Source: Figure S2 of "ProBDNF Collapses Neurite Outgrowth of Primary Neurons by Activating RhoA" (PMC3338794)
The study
The authors culture primary sensory neurons from dorsal root ganglia (DRG) and cortical neurons, expose them to the growth factor BDNF or its uncleaved precursor proBDNF, and test what each does to neurites and which receptor and signalling pathway are involved.

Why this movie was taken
It is the live-imaging recording of cultured DRG neurons treated with mature BDNF (50 ng/ml); a companion movie shows proBDNF (30 ng/ml). The cells are probably from adult Sprague-Dawley rats, plated on poly-D-lysine. It is a single phase-contrast view from an inverted microscope, with no fluorescent marker; grey levels and bright halos come from the optics. The methods give one image every 30 s for 30 min, but the file has 118 frames, so the interval per frame is unsure. No clock or scale bar is visible in the first and last frames, and it is not stated whether BDNF was added before the first frame.

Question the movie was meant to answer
Does the length of a DRG neurite change in the presence of BDNF, and if so, in which direction and how steadily?

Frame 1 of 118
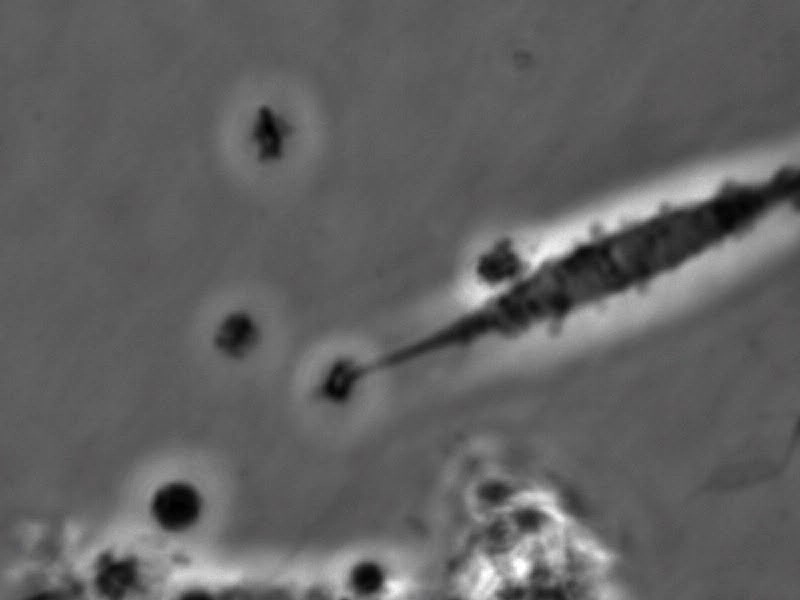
A cultured DRG sensory neuron extends neurites by balancing assembly against withdrawal at its tips. Microtubules and motors carry membrane and cargo down the shaft, while the growth cone's actin network pushes filopodia and lamellipodia forward, grips the poly-D-lysine and pulls. Mature BDNF, known from other work to signal mainly through TrkB (with p75NTR as a lower-affinity partner), can activate PI3K and MAPK pathways and modulate the Rho GTPases that set actin assembly and contraction (PMC9916151). Only some DRG neurons carry TrkB, so a response here is not guaranteed. The experiment asks whether this tip advances, holds or retreats.

At the start, the process is polarised: a thick, granular spindle bears short lateral protrusions, probably filopodia or small membrane blebs, and narrows into a thin, straight shaft. The straightness suggests tension between the spindle and its attached end. That end is a small, compact dark knot with no visible broad, spread lamellipodium, so it could be a collapsed or pausing growth cone, or debris the neurite has touched, since similar fragments lie free nearby. The spindle may be a swollen neurite segment, or the body of a bipolar cell, even a Schwann cell; phase contrast alone cannot decide. One frame cannot show growth, so this is the baseline length.

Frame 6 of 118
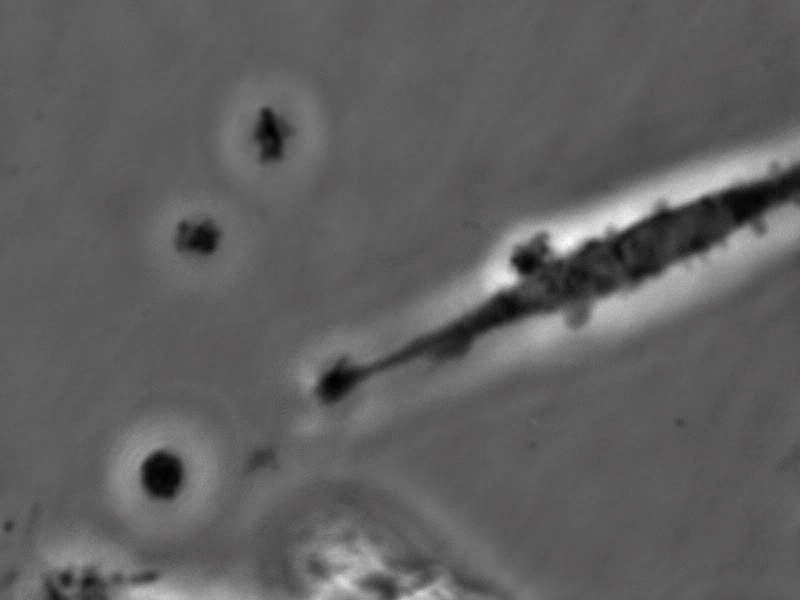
The process tip is alive and probing: it pushes forward and pulls back without yet gaining ground. The compact knot stretches ahead, gathers into a dark clump, puts out short lobes, stretches again with a faint veil at its front, and is compact once more, close to its starting position. This reshaping corrects my earlier doubt: the knot behaves as part of the process, probably a small growth cone, rather than debris. Actin assembly probably drives each reach, and myosin contraction or weak grip on the polylysine lets it fall back.

The shaft stays attached and straight while its stretch nearest the spindle thickens and gains a side swelling. Cytoplasm or membrane may be moving in, which could supply later growth, but it could also be material piling up. The spindle's lateral protrusions also change shape, so activity is not confined to the tip. So far the tip shows motility without net elongation or retraction, and nothing here can be assigned to BDNF.

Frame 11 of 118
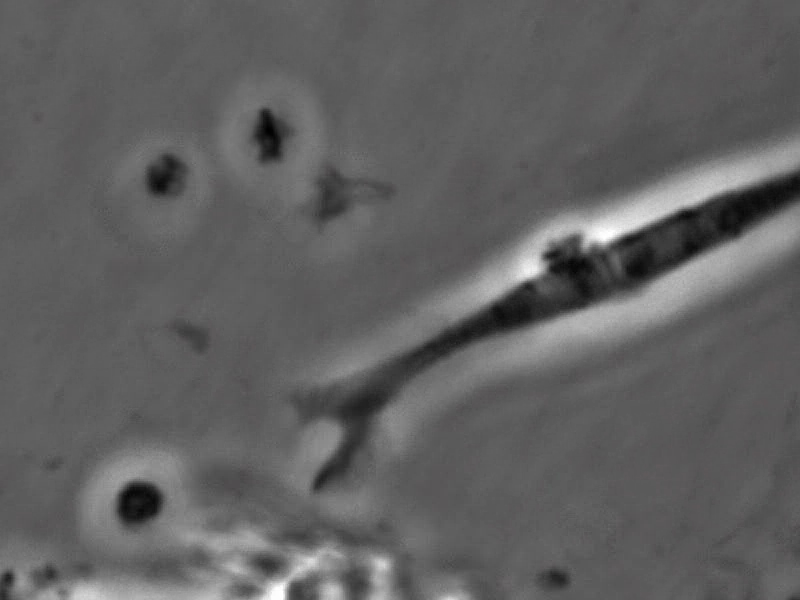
The process has switched from probing in place to spreading and net advance, ending in a fork. The shaft fills out first as the compact knot opens into a blunt, broad tip. The tip then bends toward the neighbouring cell, extends an arm that way, and finally sends a second, fainter arm ahead. The thickening supports my earlier guess that material moving down the shaft could supply growth. Actin-driven protrusion with firmer grip on the polylysine probably pulls the end into two competing fronts; one may later withdraw, so this is not yet a stable branch.

The spindle's lateral protrusions largely disappear, leaving a smoother outline, perhaps because cortical contractility eases or their membrane is reabsorbed. Its dark side clump moves away from the tip, possibly carried by rearward surface flow. Lower RhoA activity downstream of TrkB would fit, but spontaneous protrusion, or a bipolar Schwann cell exploring, would look similar. The first net change is therefore elongation, not proof of a BDNF effect.

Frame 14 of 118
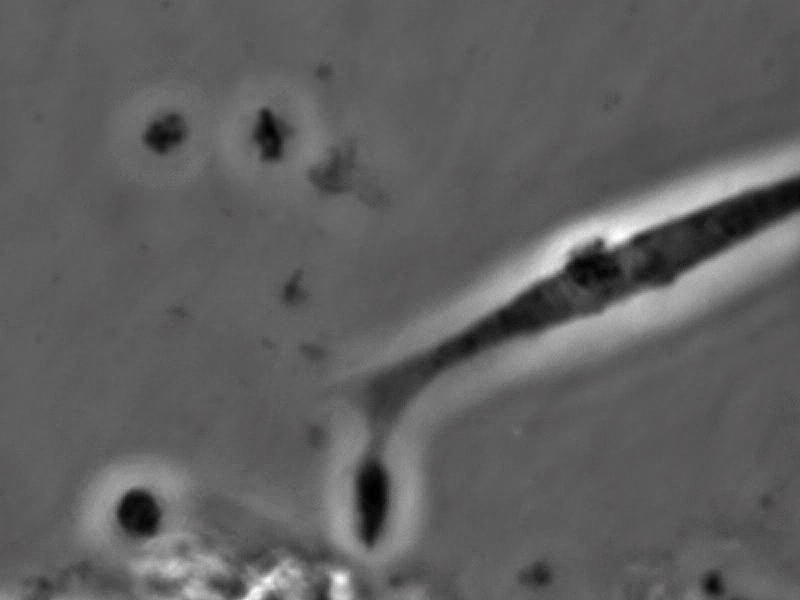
The process is resolving its fork in favour of the arm facing the neighbouring cell. That arm first thickens and swings into line, then gathers a dense, elongated swelling behind its tip while its base thins to a pale neck; its tip ends closer to the neighbour, though contact is not clear. Over the same frames the forward arm pulls back to a faint point. This fits the earlier expectation that one front would withdraw. Cytoplasm, and perhaps organelles, probably shifted into the winning arm as actomyosin pulled the losing one in.

The swelling's strong phase halo suggests it is thick and rounded, while the fork's base has flattened into a pale triangle, probably spread on the substrate. A loaded advancing tip or an arm contracting into a bulb could both look like this. The side clump keeps drifting rearward, consistent with surface flow. Length is gained along one arm and lost along the other, so this is redirection with modest elongation, still not attributable to BDNF.

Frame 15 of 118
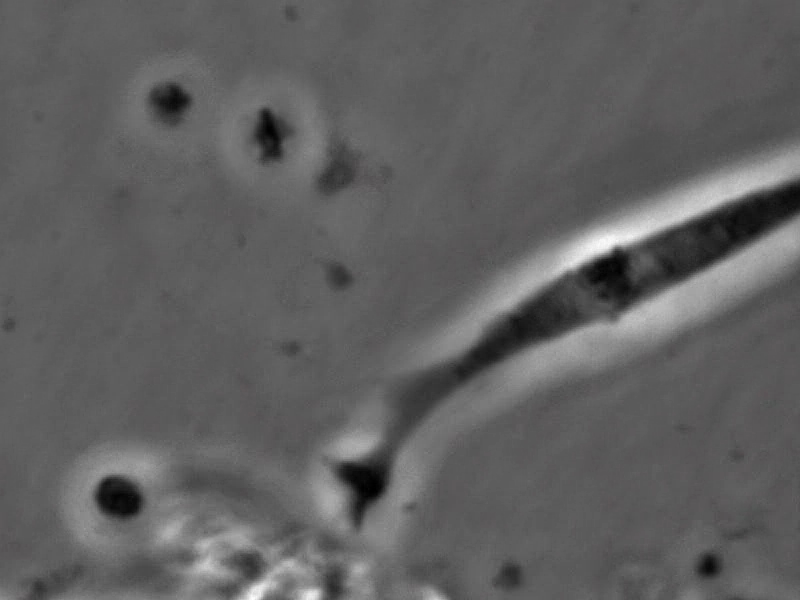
The process has completed its turn: the forward arm is now absorbed, and the remaining arm takes over as the single leading end. The fork's sharp corner has rounded into a smooth curve set back toward the spindle, as expected if tension took up the slack once the forward attachment let go. The pale, flattened region now runs directly into the arm, and the narrow neck has shortened and widened.

The dense swelling has opened into a three-cornered tip, with one point toward the neighbouring cell and a new one to the side. This favours an active growth cone over an arm simply balling up, probably with actin protrusion restarting at two places. The tip has not advanced, however; it sits slightly farther from the neighbour, and the cut corner makes the path shorter. The side clump moves farther rearward and now spans the spindle, still compatible with surface flow. The process therefore consolidates its new direction with a small loss of length, showing that growth is unsteady.

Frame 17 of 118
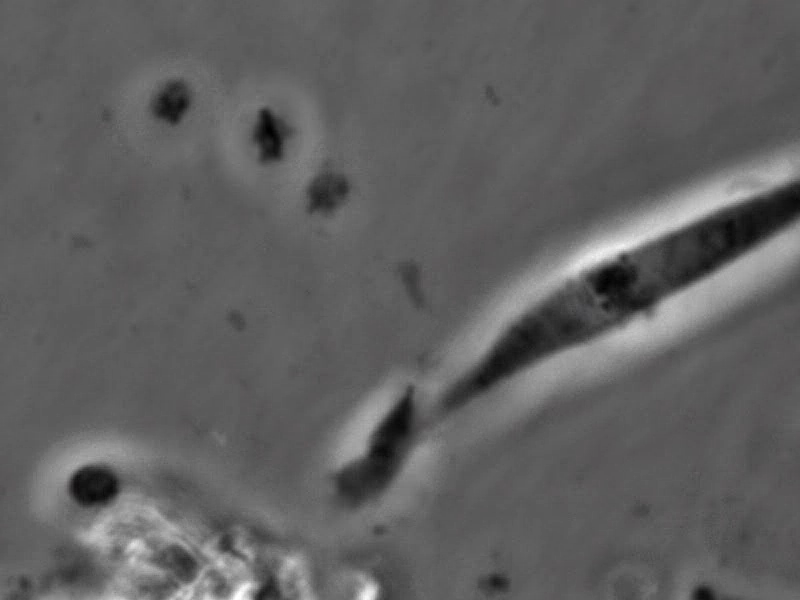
The process is losing its broad connection to the dense body at its tip. The body first rounds up, curling around a paler centre with a strong halo, as the flat pale neck collapses to a taper. It then re-spreads into an elongated shape with its own rear point beside the shaft's end. Only a faint grey strand may still join them, perhaps a thin membrane tether, though the halo could hide more.

Actomyosin contraction could have pinched the neck while the tip lost and regained grip. But such quick rounding and re-spreading, with a separate outline, also fits a small motile cell or shed fragment that had been touching the process. This weakens my earlier reading of the swelling as simply the process's growth cone.

Length now depends on what is counted: the clearly continuous shaft has shortened, while the body's front stays near its former position. The side clump has stopped drifting rearward and become more compact, so steady surface flow is less certain.

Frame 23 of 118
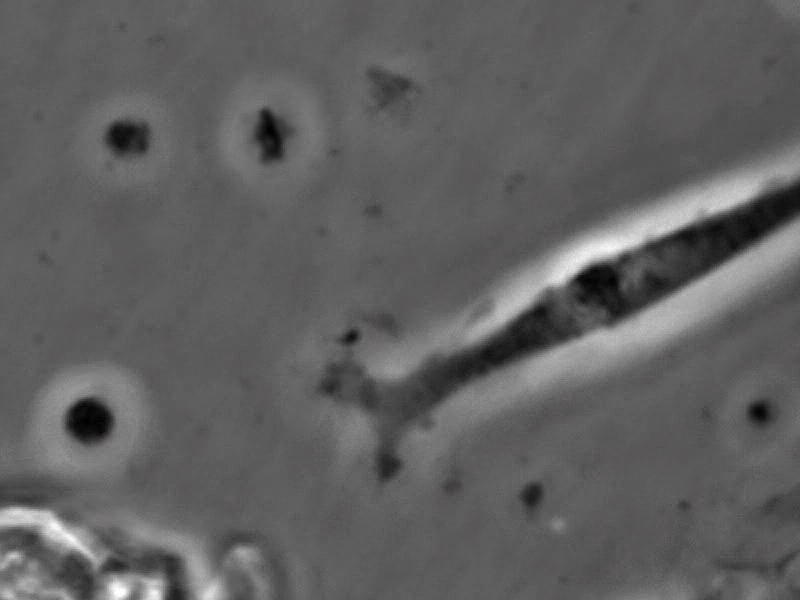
The process has regained a broad connection to its tip, then reopened that tip into a fork. The dense body rejoins the shaft and throws out thin curved edges around a pale centre, probably ruffling membrane driven by actin. It then broadens into a blunt end as the neck fills out. This corrects my leaning toward a separate cell or shed fragment: the body was more likely the process's own growth cone on a stretched, very thin neck, though phase contrast cannot exclude overlap.

The blunt end next splits, with one lumpy arm swinging away from the neighbouring cell and a short, knobbed one pointing toward it. The neighbour itself moves off, so no contact forms. The pale fork suggests cytoplasm spread thin, perhaps with grip at two sites pulling apart.

The continuous shaft is longer and thicker than at its narrowest, but neither arm reaches as far as the earlier front. The process has therefore recovered its connection and changed direction without clear net elongation.

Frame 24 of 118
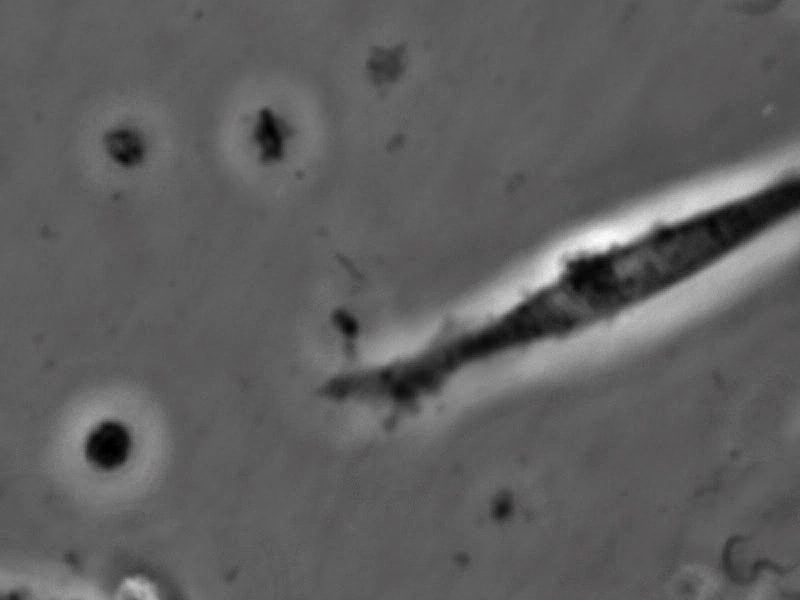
The process is pulling in one arm of its fork again, so a single front is left without any gain in length. The knobbed arm that pointed toward the departing neighbour shrinks to a short stub, while the other narrows into a pointed tip in line with the shaft, reaching about as far as before. Dense material collects where the two arms met. Grip at the knobbed arm probably failed, and actomyosin drew its membrane and cytoplasm back into the base. The pale, flat end becomes darker and lumpy, consistent with spread membrane thickening as it contracts.

Fine lateral protrusions return along the shaft and spindle, and the side clump bulges from the surface. They could be short filopodia, small blebs or retraction remnants, though sharper focus may exaggerate them. The smooth outline I linked to eased contractility was therefore not lasting, which weakens it as a sign of sustained low RhoA. A dark fragment beside the tip has a short stalk, but no clear connection to the process.

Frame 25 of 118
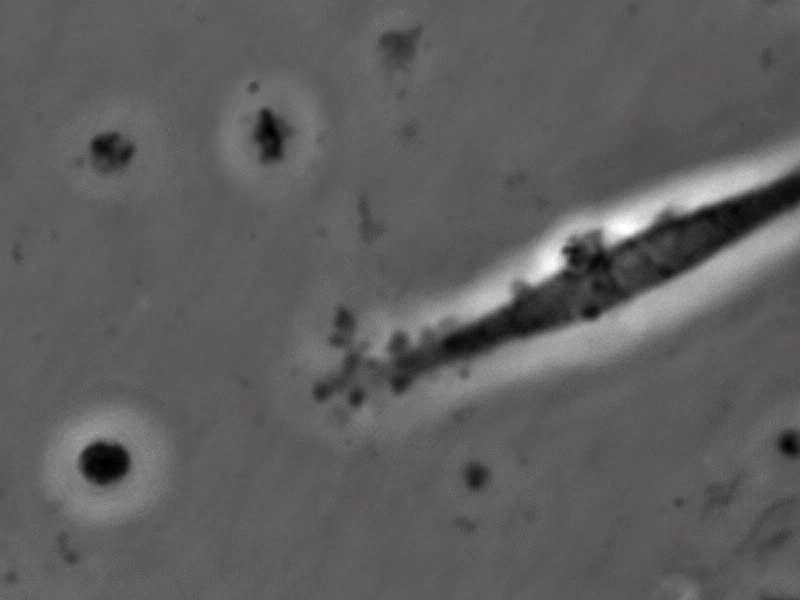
The process is breaking up its solid front into small rounded lobes, so the end looks more like blebbing or beading than a crawling growth cone. The pointed arm from the previous frame becomes a loose cluster of knobs joined by faint strands. The cluster still reaches about as far as before, but the thick, continuous shaft now stops farther back, near the old fork's base. The stalked fragment I kept separate now seems linked to this cluster, so it may belong to the process.

The shaft's lateral protrusions are now rounder, favouring blebs over filopodia, and the side clump has opened into a lobed outgrowth. Blebs arise in other cells when actomyosin pressure pushes membrane off a weakened cortex, so local contraction is probable here; early tip degeneration could look similar. The spindle stays thick and unbroken, which argues against collapse of the whole cell. No elongation has occurred, and the solid part has shortened.

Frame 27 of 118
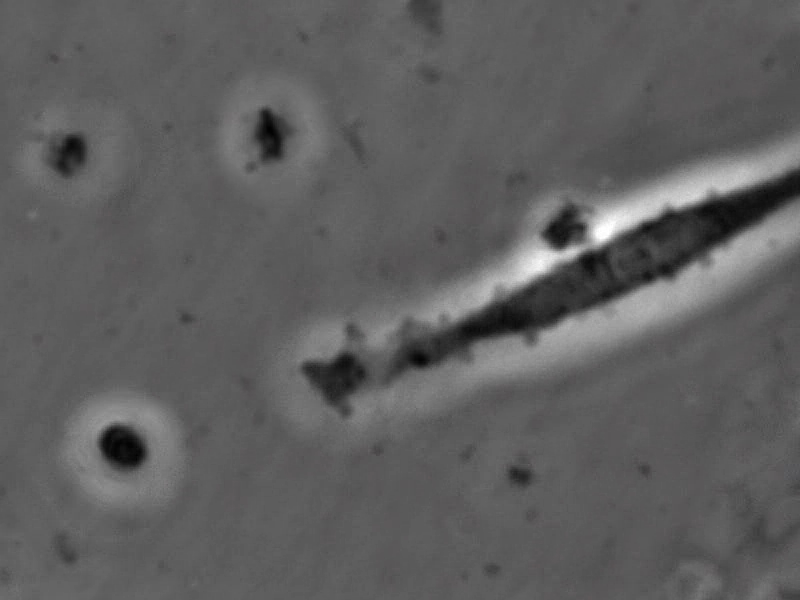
The process is gathering its beaded front back into one body, so the breakup was at least partly reversible. The knobs first line up as a lumpy chain continuing the shaft, then merge into a dense, angular tip with several short points. Blebs elsewhere retract when actin and myosin rebuild beneath the membrane, and that probably happens here; such quick reassembly weakens my suggestion of early degeneration. The shaft still ends in a thin taper, with a pale gap and at most a faint strand before the tip, much like the earlier stretched neck. Front and solid shaft both end about where they did, so there is no clear net growth or loss.

The side clump now sits off the spindle with its own halo. It was therefore more likely a small cell or debris touching it than an outgrowth, which undercuts my surface-flow reading. A rounded, nucleus-like outline inside the spindle makes a bipolar cell body more likely than a swollen neurite, though phase contrast cannot confirm it.

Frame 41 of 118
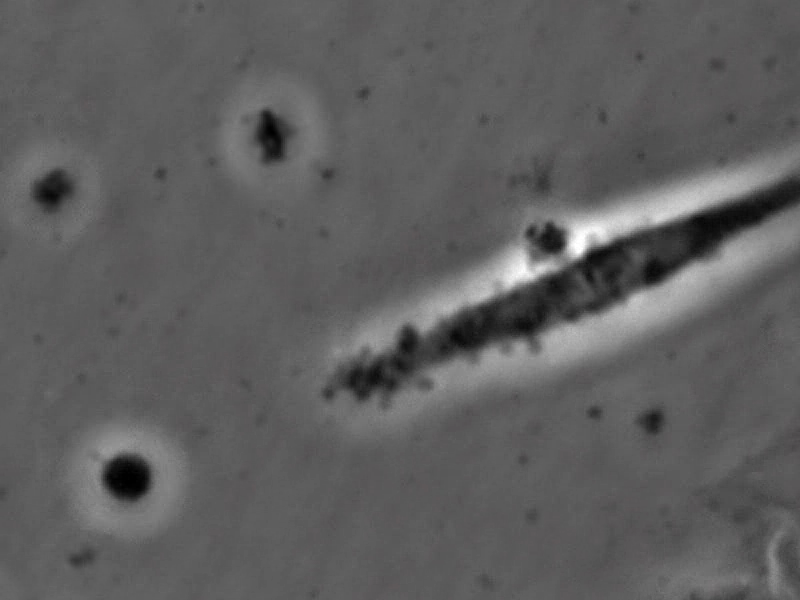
The process is consolidating behind a restless, blebbing tip: its solid shaft thickens forward while its outermost front slips back slightly. The angular tip soon breaks into rounded knobs again, then repeatedly clusters and loosens without rebuilding a broad growth cone. Repeated loss and repair of attachment between membrane and actin cortex under actomyosin pressure probably drives this, though local degeneration remains possible.

Meanwhile the pale gap fills and the thin taper widens into a lumpy, continuous shaft. The cell body itself contributes: its pale, nucleus-like middle slides toward the tip by about half the spindle's width until about frame 36, its rear narrowing behind it, and then it begins to slip back. Cytoplasm has therefore probably moved forward with the body, perhaps squeezed by contraction at the rear. Small blebs keep changing along its sides.

The side clump briefly overlaps the spindle, separates and drifts tipward, further supporting an independent object rather than surface flow. The process gains thickness and continuity but no overall length, with no sustained BDNF-linked elongation so far.

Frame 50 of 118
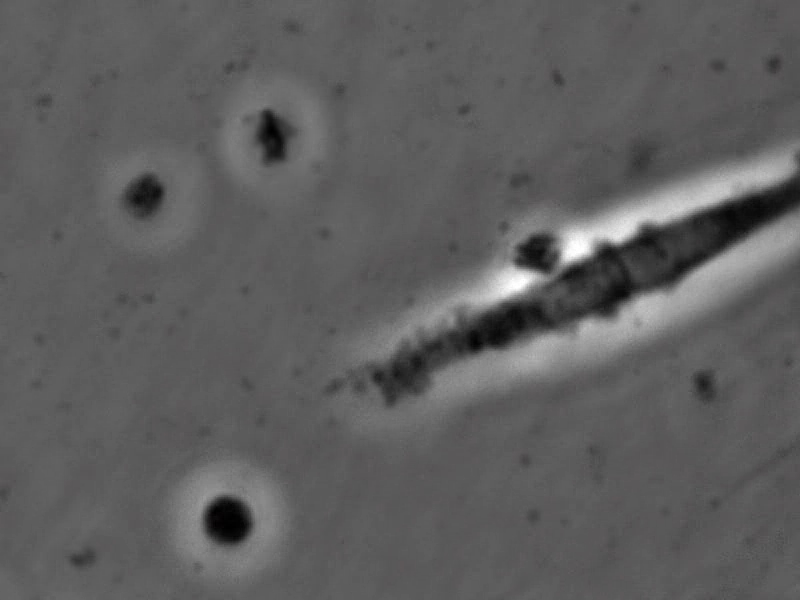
The cell body is now moving away from the tip, and the process starts to withdraw its solid end while a thin remnant keeps hold of the old front. The knobs first gather into a compact, blunt end that reaches about as far as before. The end then narrows, and its dense part slips back toward the spindle, leaving a faint, beaded strand ahead. That strand is probably a retraction fibre or membrane tether still stuck to the polylysine as actomyosin pulls cytoplasm rearward, though degenerating membrane could look the same. Blebs persist along the shaft, so the cortex remains unsettled and no broad growth cone returns.

The spindle's middle becomes paler and more clearly outlined, again suggesting a nucleus within a cell body. This pale middle slides rearward by over half the spindle's width, so the withdrawal is partly movement of the whole body rather than of the neurite alone. The side clump stays close beside it.

Two nearby rounded bodies and a small fragment drift the same general way, probably carried passively by medium flow, while the process's front stays anchored. The outermost reach barely changes, but the solid part is slightly shorter, so these frames still show no BDNF-linked elongation.

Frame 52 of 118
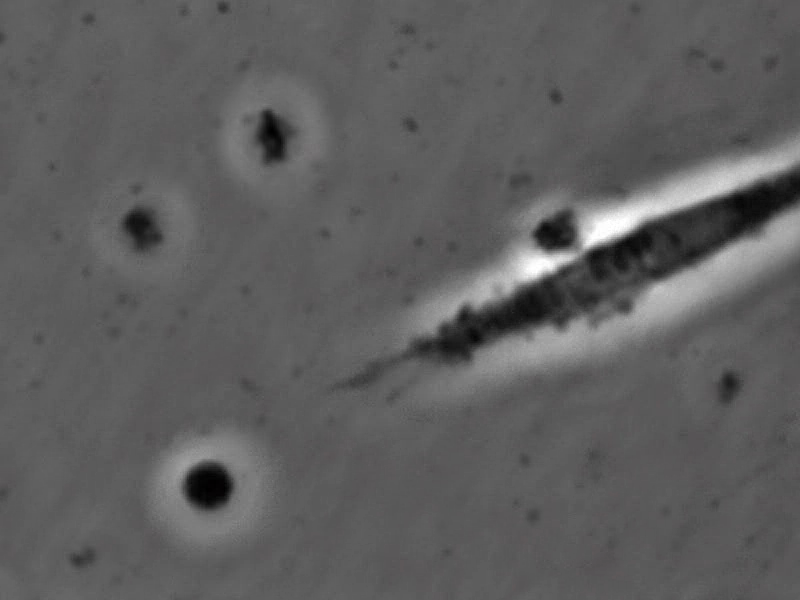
The process pulls its solid end back toward the spindle while its old front stays anchored, continuing the withdrawal noted earlier. The tip first thins into a knobbed taper with little change in reach. In the last step the dense part slips back abruptly, leaving a slender, nearly straight strand to the former front and a fainter one beside it. The beaded remnant has thus become smooth and taut, favouring retraction fibres held by adhesions under actomyosin tension over degenerating membrane.

Across the spindle, a dark transverse band becomes a row of rounded loops, while blebs gather along one flank and the opposite edge smooths. These are probably surface folds or blebs over the cell body as cortical pressure shifts, rather than nuclear change.

The nearby bodies now move in different directions, so my uniform medium-flow explanation looks wrong; jostling or weak attachment is likelier. Solid length clearly falls while total reach holds: retraction with mature BDNF present, though not demonstrably caused by it.

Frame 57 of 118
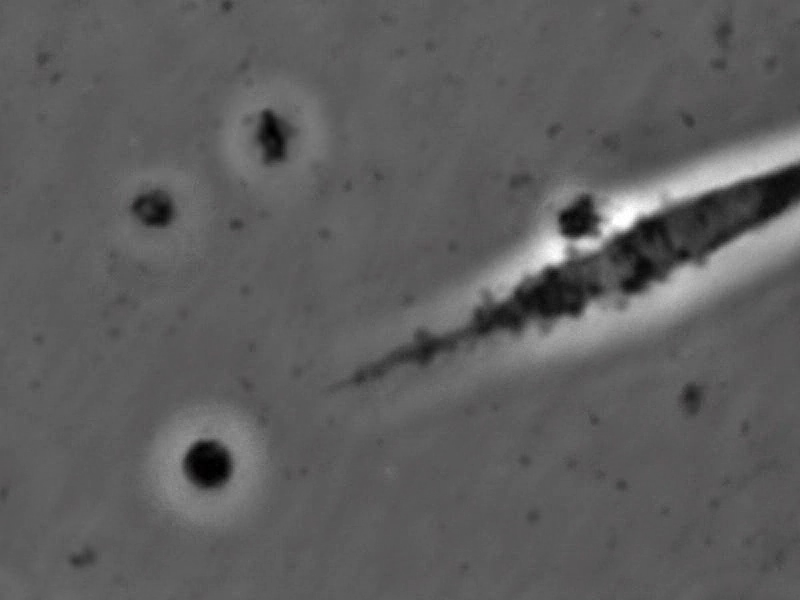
The process keeps drawing its thick part back toward the spindle, more gradually than in the last abrupt slip, while its anchored strand partly refills. The broad, blebbing region now begins farther back, leaving a longer slender end that still reaches the old front. The cell body moves the same way: its pale middle slides a further half spindle width from the tip, so much of this slower withdrawal is the body backing off rather than the neurite shortening.

The fainter second strand is lost early. The main strand then darkens, gains small swellings that change from frame to frame, and ends as a continuous, knobbed taper. So I was too quick to call it just a retraction fibre: it is probably still open to cytoplasm, some of it pushed in by contraction behind. Beading from membrane tension, or early degeneration, could look similar.

Round blebs keep appearing and disappearing along both flanks, and dark folds shift over the spindle, so cortical pressure probably remains high. No broad growth cone forms. Total reach holds while the thick part retreats and the tip thins, so there is still no elongation to assign to BDNF.

